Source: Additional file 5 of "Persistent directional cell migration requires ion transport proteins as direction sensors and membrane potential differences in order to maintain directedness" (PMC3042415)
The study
The authors expose cultured bone cells to a direct-current electric field, in which the cells elongate and migrate, and test the part played by ion transport proteins and membrane potential. Primary osteoblasts from fetal rat calvaria move towards the cathode; a human line, SaOS-2, moves towards the anode.

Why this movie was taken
It shows the calvarial cells. They were exposed to 0.5 V/mm for 5 h, washed, and given 0.5 µM DiBAC4(3) in HBSS at 37 °C. This is a negatively charged fluorescent dye that enters cells more readily where the membrane is depolarized; brighter means more dye, but signal can also vary with cell shape. Single greyscale panel, inverted fluorescence microscope, 40x objective. The caption gives one image every 35 s for 20 min, which does not fit the file's 86 frames, so exact timing is uncertain. No clock is printed, and field and migration directions are not marked. Scale bar 50 µm.

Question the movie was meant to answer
How does dye signal change over time and across the cell after the dye is added?

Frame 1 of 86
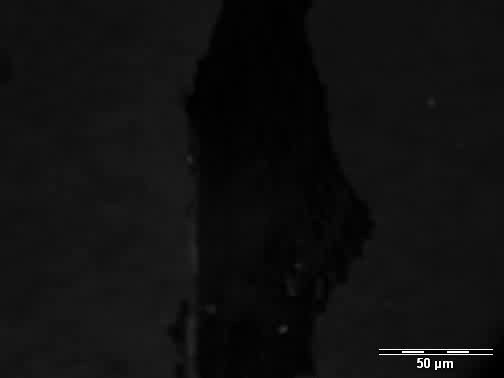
The system is a primary osteoblast from fetal rat calvaria, or possibly a few in contact, stretched beyond the field of view after 5 h at 0.5 V/mm. Osteoblasts, like other cells, hold their interior negative using ion pumps and selective channels, and that voltage helps set ion entry, including the calcium entry that can steer adhesion and contraction. In an applied field, the membrane facing the anode is expected to hyperpolarize and that facing the cathode to depolarize. The field is now off, so the dye can only reveal what persists, such as altered channel or pump activity. DiBAC4(3) is an anion: a negative interior holds it out, and a depolarized cell accumulates more, where it binds proteins and membranes and fluoresces more strongly.

At this moment the cell has taken up little dye, standing as a dark silhouette against a brighter surround, probably dye in the medium or stuck to the substrate. This is the starting point of loading and does not yet measure voltage. The mid-body is slightly brighter than the ends, perhaps because it is thicker around the nucleus or is loading first. One flank is ragged and perforated, suggesting protrusions or retracting attachments; the other is straighter, with a bright border of uncertain origin. Neither flank can be assigned to an electrode.

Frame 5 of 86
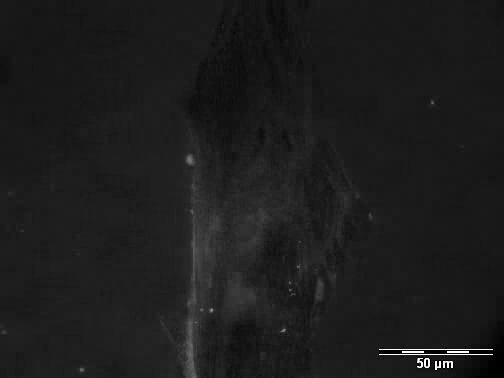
The osteoblast is now loading with DiBAC4(3): over four frame intervals its mid-body brightens four- to fivefold and passes the medium. The surround also rises, by about 40%, perhaps as added dye mixes in or coats the substrate, but far too little to account for the cell's gain. The anion is probably crossing the plasma membrane and fluorescing as it binds membranes and proteins inside.

Uptake is uneven. The straight flank and two rounded mid-body patches lead, while the tapered end and much of the ragged flank lag. That fits a lasting voltage difference across the cell, but also a thicker body with more internal membrane, since the patches are probably nuclear or perinuclear regions. Because the straight border was bright before the interior filled, its lead alone is not evidence of depolarization; a folded edge could hold extra dye. Lengthwise striations emerge, perhaps membrane ridges over stress fibres. The outline hardly moves, and the signal is still rising, so the pattern is not yet a voltage map.

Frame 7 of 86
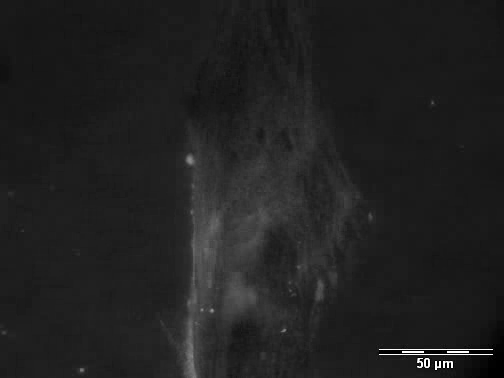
The osteoblast keeps taking up DiBAC4(3), and the dye now fills the mid-body from the straight flank almost to the ragged one. Signal climbs steadily over these two intervals while the medium stays nearly level, so loading has not approached a plateau.

The cytoplasm just inside the straight edge brightens into lengthwise streaks, so the lead there is no longer only a bright border. Yet in the tapered part, the side continuing from the ragged flank passes the medium while the corner on the straight-flank side fills more slowly and is still darker than it. A simple flank-to-flank voltage gradient would not predict that; local thickness and membrane content probably contribute.

An oval of about 15 by 25 µm stays dim between brighter regions. It is not excluding dye, since it brightens at almost the same pace as the ragged flank. That suggests thin cytoplasm with little dye-binding membrane, although a dye-poor nucleus of this size cannot yet be ruled out. The outline holds still, so spreading or retraction does not explain the brightening.

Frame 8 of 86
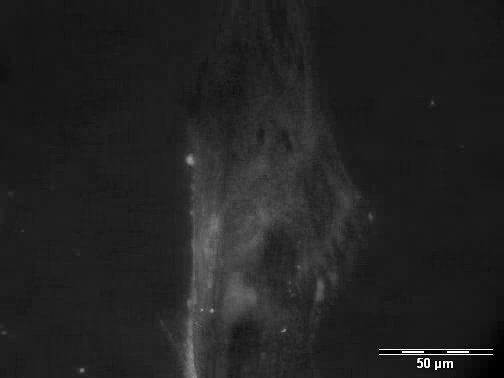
The osteoblast gains about as much DiBAC4(3) in this single interval as in the ones before: the streaks along the straight flank and the rounded patch brighten by about a sixth and the mid-body cytoplasm by a tenth or more, while the medium does not change. Uptake in this thicker part shows no sign of slowing. The ragged flank and the dim oval also brighten, but their steps have been shrinking since frame 5, so these areas may already be filling toward a lower limit.

The distribution of dye holds. The streaks and patch stay brightest, the tapered corner remains among the dimmest parts although it has now caught up with the medium, and the outline and attachments keep their places. A pattern this fixed while dye accumulates suggests that stable architecture, such as thickness and organelle membrane, shapes much of it, although a steady voltage difference would also persist.

A second dim area lies on the other side of the bright patch. The patch is therefore probably a thicker, organelle-rich region between two thin ones, although part of an overlapping cell is possible.

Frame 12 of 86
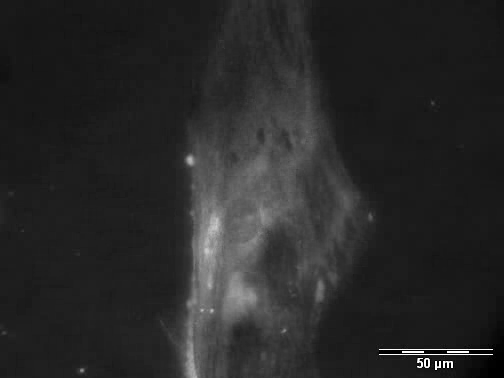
The osteoblast is still accumulating DiBAC4(3), brightening steadily over these four intervals while the medium stays level. The tapered corner on the straight-flank side, only level with the medium four intervals ago, is now about one and a half times as bright: it was loading late rather than excluding dye, perhaps because it is thin.

The largest gain is in a lengthwise streak about 30 µm long inside the straight flank. Local depolarization could do this, but so could a thick, membrane-rich ridge or an overlapping cell. Mitochondria are an unlikely cause, since their negative interior should repel this anion.

Dye now outlines a rounded body about 15–20 µm across, with a bright curved rim, beside the dim oval. This is a good candidate for the nucleus, with dye in the surrounding membranes. The neighbouring dim oval lacks such a rim, so it is more likely a thin area or a gap between cells. The outline still holds.

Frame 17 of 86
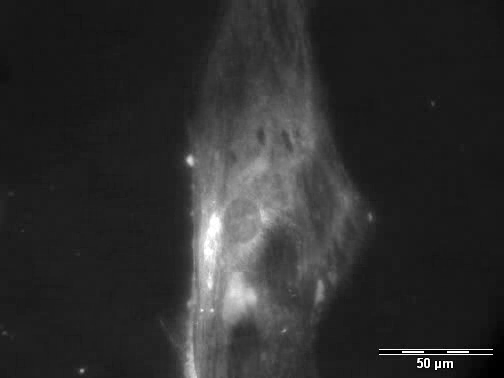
The osteoblast continues to accumulate DiBAC4(3) while the medium stays level, but its regions now part ways. The streak inside the straight flank gains as fast as ever and its core has reached the top of the display range, so further uptake there will be under-read. The ragged flank and the large dim oval still brighten, but at less than half their pace around frame 5. Thin cytoplasm with few binding sites should come into balance with the medium early, whereas thick, membrane-rich cytoplasm takes longer to fill, so this difference in timing favours structure over voltage alone.

The streak's saturated core is only about 5 µm wide, and that sharpness also argues against a simple voltage explanation. With the field off, continuous cytoplasm should be almost isopotential over such distances, and dye could diffuse between neighbouring regions. Denser binding membrane, greater thickness, or a separate, more depolarized cell lying alongside is more likely.

The rounded body now stands out as a smooth oval, about 16 by 19 µm, dimmer than the surrounding cytoplasm and containing brighter marks that may be nucleoli. This strengthens its reading as a nucleus, with the bright wedge beside it probably perinuclear membrane. The outline holds.

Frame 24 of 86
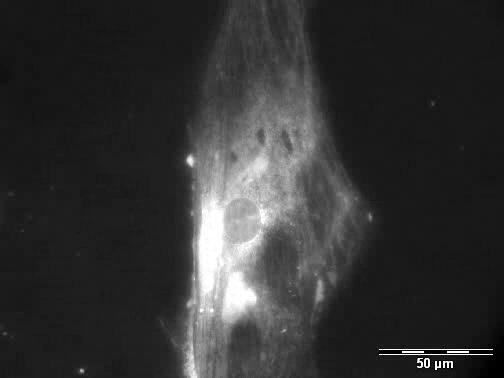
The osteoblast's thick central cytoplasm is still accumulating DiBAC4(3) without a plateau, and the dye begins to pick out its internal membranes. Cytoplasm around the oval body brightens into a fine granular texture, probably ER and other organelles, while the oval gains less and stays smooth. With its sharp outline and brighter internal marks, it is now convincingly a nucleus.

The streak inside the straight flank has whitened progressively into a band about 10 by 40 µm. It is saturated, so some of this widening is simply its dimmer margins reaching the display limit, and its further uptake cannot be compared with the rest. Its edge stays abrupt beside the nucleus, which favours a thick ridge or an overlapping, more heavily loaded cell over a smooth voltage gradient. The bright patch beyond the nucleus also saturates. The cytoplasm between streak, nucleus and patch is now filling fast, about three times as fast as the granular cytoplasm on the other side of the nucleus, so all of these may be one perinuclear zone.

The ragged flank, dim oval and tapered end are close to levelling off, each gaining about 1 grey level or less per interval against 4 to 5 near frame 5. The outline holds, so uptake remains strongly local without visible migration or retraction.

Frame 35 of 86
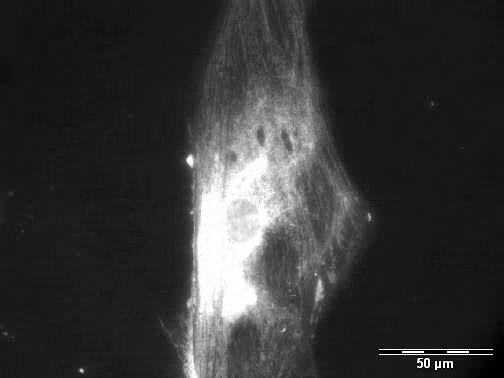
The osteoblast keeps accumulating DiBAC4(3), and the heavy loading now surrounds its nucleus. The streak along the straight flank, the patch beyond the nucleus and the cytoplasm between them have merged into one saturated region, and a wedge on the tapered side of the nucleus has joined it. Saturation could hide a boundary, but the intervening cytoplasm filled in step by step, so thick, organelle-rich perinuclear cytoplasm with many binding sites is probably the main cause. Because the nucleus lies close to the straight flank, this alone could make that side brighter without a voltage difference.

The nucleus itself brightens steadily, by about a quarter over these eleven intervals, so dye in it or in the cytoplasm above and below it is still rising. The large dim oval shows lengthwise striations, so it is more likely thin cytoplasm crossed by stress fibres than a gap. Specks there sharpen at the same time, so part of this new detail is probably better focus rather than new dye.

The ragged flank and dim oval have all but stopped gaining, while the medium has dimmed by about 6%. Thin cytoplasm is therefore probably near balance with the medium, though slight bleaching or loss of dye from the medium could contribute. The outline holds.

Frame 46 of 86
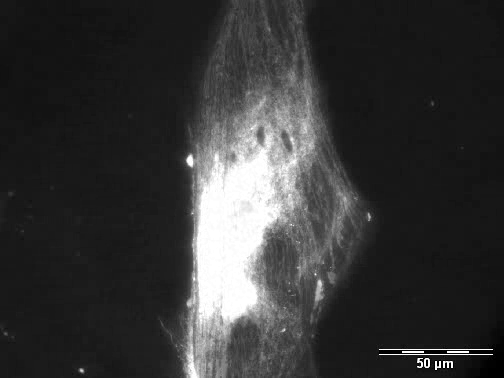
The osteoblast is still loading DiBAC4(3), and its nucleus disappears into the saturated perinuclear region. The nuclear signal goes on rising, slightly more slowly than before, until it too meets the display limit and only a faint remnant shows; this is continued loading rather than a sudden burst. Glare from the bright rim is not a sufficient cause, because the large dim oval, also bordering saturated cytoplasm, stays dark. Dye probably accumulates in membrane-rich cytoplasm above and below the nucleus, and perhaps enters through nuclear pores and binds nuclear proteins. Neither would map voltage at the cell surface.

Granular cytoplasm between the nucleus and the tapered end also fills, while the tapered end, dim oval and ragged flank show essentially no net gain. Thin regions have probably reached balance with the medium while thick, binding-rich cytoplasm keeps taking up dye; saturation hides whether uptake in the brightest region is slowing. Three small spindle-shaped areas beyond this front remain dimmer than their surroundings, so they may be vacuoles or very thin spots. The outline holds and the medium dims only slightly, giving no sign of migration or contraction.

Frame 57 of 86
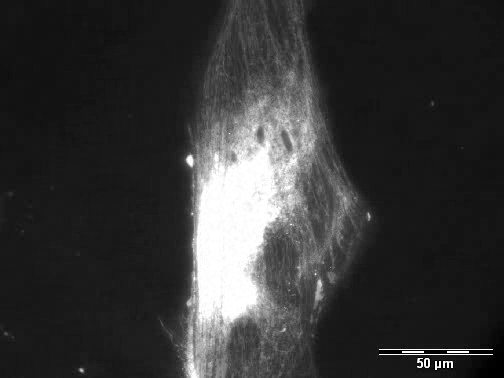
The osteoblast is still gaining DiBAC4(3), but the visible changes are now small and confined to the margins of its heavily loaded perinuclear cytoplasm. The last trace of the nucleus fades gradually into saturation, so nuclear and cytoplasmic dye can no longer be told apart; this does not show that their concentrations are equal. Granular cytoplasm toward the tapered end and beside the nucleus brightens slightly, probably as dye keeps binding to organelle membranes.

The ragged flank and the striated dim oval hardly change, which supports near-equilibrium in thin cytoplasm with few binding sites. The slower spread of the bright region could mean that uptake is slowing, but saturation hides the region where most dye has collected, so a true plateau cannot be claimed. The small spindle-shaped areas stay dark as their surroundings brighten, consistent with dye-poor vacuoles or local thin spots. The outline and attachments hold, so cell movement does not explain the pattern, and a lasting voltage difference remains unproven.

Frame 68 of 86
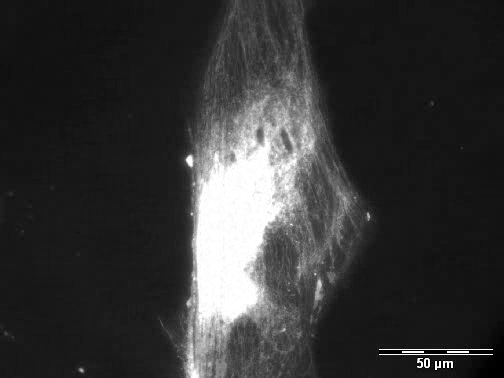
The osteoblast's visible DiBAC4(3) uptake has nearly levelled off. The saturated perinuclear region barely advances over these eleven intervals, and the granular cytoplasm toward the tapered end shows no clear net gain, only small shifts in its texture, perhaps organelles rearranging. Entry and exit of dye are probably close to balance in this measurable cytoplasm, though bleaching offsetting continued uptake could look the same. The saturated core may still be loading unseen.

The ragged flank and striated dim area stay dim even as the visible gain slows, so slow loading alone is a less likely reason for their low signal. Near balance, voltage sets the free dye concentration, but thickness and binding sites still scale the brightness, and the dim areas' sharp borders fit such structural differences better than local voltage. The spindle-shaped areas also remain dye-poor. The outline and attachments hold, giving no sign of migration.

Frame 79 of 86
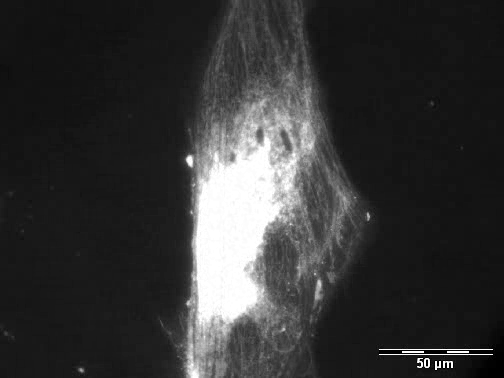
The osteoblast has stayed close to a steady dye level over these eleven intervals, extending the near-plateau seen at frame 68. The saturated perinuclear region advances by less than 1%, and the granular cytoplasm around the dye-poor spindle-shaped areas shows no gain clearly beyond frame-to-frame variation. The ragged flank and the tapered part beside it fade slightly, by about 3–4%.

Entry and exit of DiBAC4(3) are therefore probably near balance in the cytoplasm that can still be measured. The slight fading need not mean repolarization: the medium has also been dimming, so bleaching or loss of free dye is the simpler explanation, and it could be masking slow uptake elsewhere. The saturated core remains unreadable. The striated dim area and the ragged flank stay dim with the same sharp borders, so the contrast across the cell is persistent rather than just a difference in loading speed. That persistence fits fixed differences in thickness and binding membrane, but cannot exclude a sustained voltage difference. The outline and attachments hold, with no sign that the cell is migrating or contracting.

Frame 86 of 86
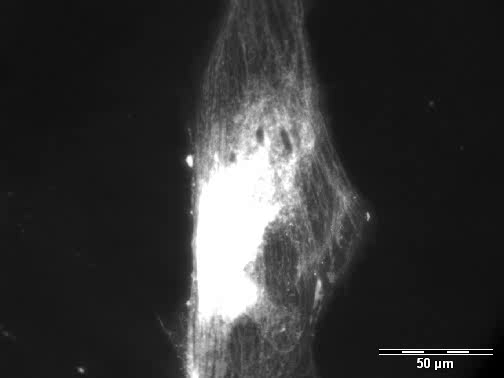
The osteoblast ends the movie close to a steady DiBAC4(3) level: its measurable cytoplasm shows no net gain over these seven intervals, and the outline and attachments hold. Grey specks reappear at the saturated margin on the tapered side of the nucleus together with a change in image compression, so they are not evidence of dye loss or repolarization.

Over the whole movie, the cell loaded from darker than the medium to a strongly uneven near-plateau, brightest around the nucleus beside the straight flank and dim in the striated area, ragged flank and tapered end. These thin parts levelled off first and the thick cytoplasm much later, which is what differences in binding capacity would produce. The ragged flank ends about 12% below its peak and the medium about 20% below its own, so bleaching or loss of free dye probably accounts for that slight fall. Thick, membrane-rich perinuclear cytoplasm probably explains much of the pattern. A lasting voltage difference remains possible, but testing it would need unsaturated signal, correction for thickness and binding, a known field direction and unexposed cells for comparison.

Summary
Osteoblasts hold their interior negative with ion pumps and channels, which limits entry of the anion DiBAC4(3); depolarization lets more in, where it fluoresces on binding membranes and proteins. With the field off, only lasting changes could be reported. Times assume 20 min over 86 frames, with 35 s intervals in brackets.

At frame 1 the osteoblast held little dye and stood darker than the medium. By frame 5, about 1 min (2), its mid-body was brighter than the medium. Thin parts (ragged flank, dim oval, tapered end) were close to levelling off by frame 24, about 5 min (13), when dye outlined the nucleus and a streak along the straight flank and a patch beyond the nucleus were saturating. These merged by frame 35, about 8 min (20), and hid the nucleus by frame 57, about 13 min (33). Granular cytoplasm levelled off near frame 52, about 12 min (30), probably because dye entry and exit approached balance. The ragged flank then faded about 12% from its peak while the medium dimmed about 20% from its own, probably bleaching or loss of free dye. The outline held, without visible migration.

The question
The movie answers this partly. Over time, every part of the cell loads, but with different courses: thin regions slow from about frame 8 and are flat by frame 35, while granular cytoplasm rises until about frame 52 and the perinuclear region rises into saturation. Across the cell, signal becomes strongly uneven: highest around the nucleus beside the straight flank, and lower in the ragged flank and tapered end (frames 24, 57, 86). This is compatible with greater depolarization on one side. However, thickness, binding membrane and the off-centre nucleus could produce it too, and the sharp borders and early levelling of thin parts favour structure. In other work, most calvarial cells lay across a field of this strength after 5 h and extended protrusions on the cathodal side (PMC2702840), so the field may have run from flank to flank here, but its direction is unmarked. In the paper's SaOS-2 movie, several cells fill first along the same flank, which its caption calls the depolarized rear; a side shared by several cells is better evidence of polarity than the single cell here. Saturation and the lack of an unexposed control still prevent a voltage reading. Absolute rates are uncertain because the timing is.

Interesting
1. The streak and patch gain about three times as fast as the ragged flank between frames 8 and 12, and do not slow before saturating. They could be thick, membrane-rich cytoplasm, or parts of an overlapping cell. I am moderately confident that structure contributes. Shorter exposures, confocal sections, a membrane stain and a voltage-insensitive volume dye would test this.

2. Two dim, striated areas keep sharp borders throughout and level off early. They may be thin, organelle-poor cytoplasm crossed by stress fibres; I am moderately confident of the thinness, less so of the fibres, which became clear partly as focus improved. Fixing the same cell and labelling actin, ER and mitochondria would test both, with confocal sections for thickness.

3. The nucleus is clear at frame 24 but, brightening continuously, is lost in saturation by frame 57. Dye may bind nuclear proteins, or overlying cytoplasm may hide the nucleus. I cannot choose. Unsaturated confocal sections with a DNA stain would separate these, and calibrating dye against imposed voltage would show how much signal is binding.

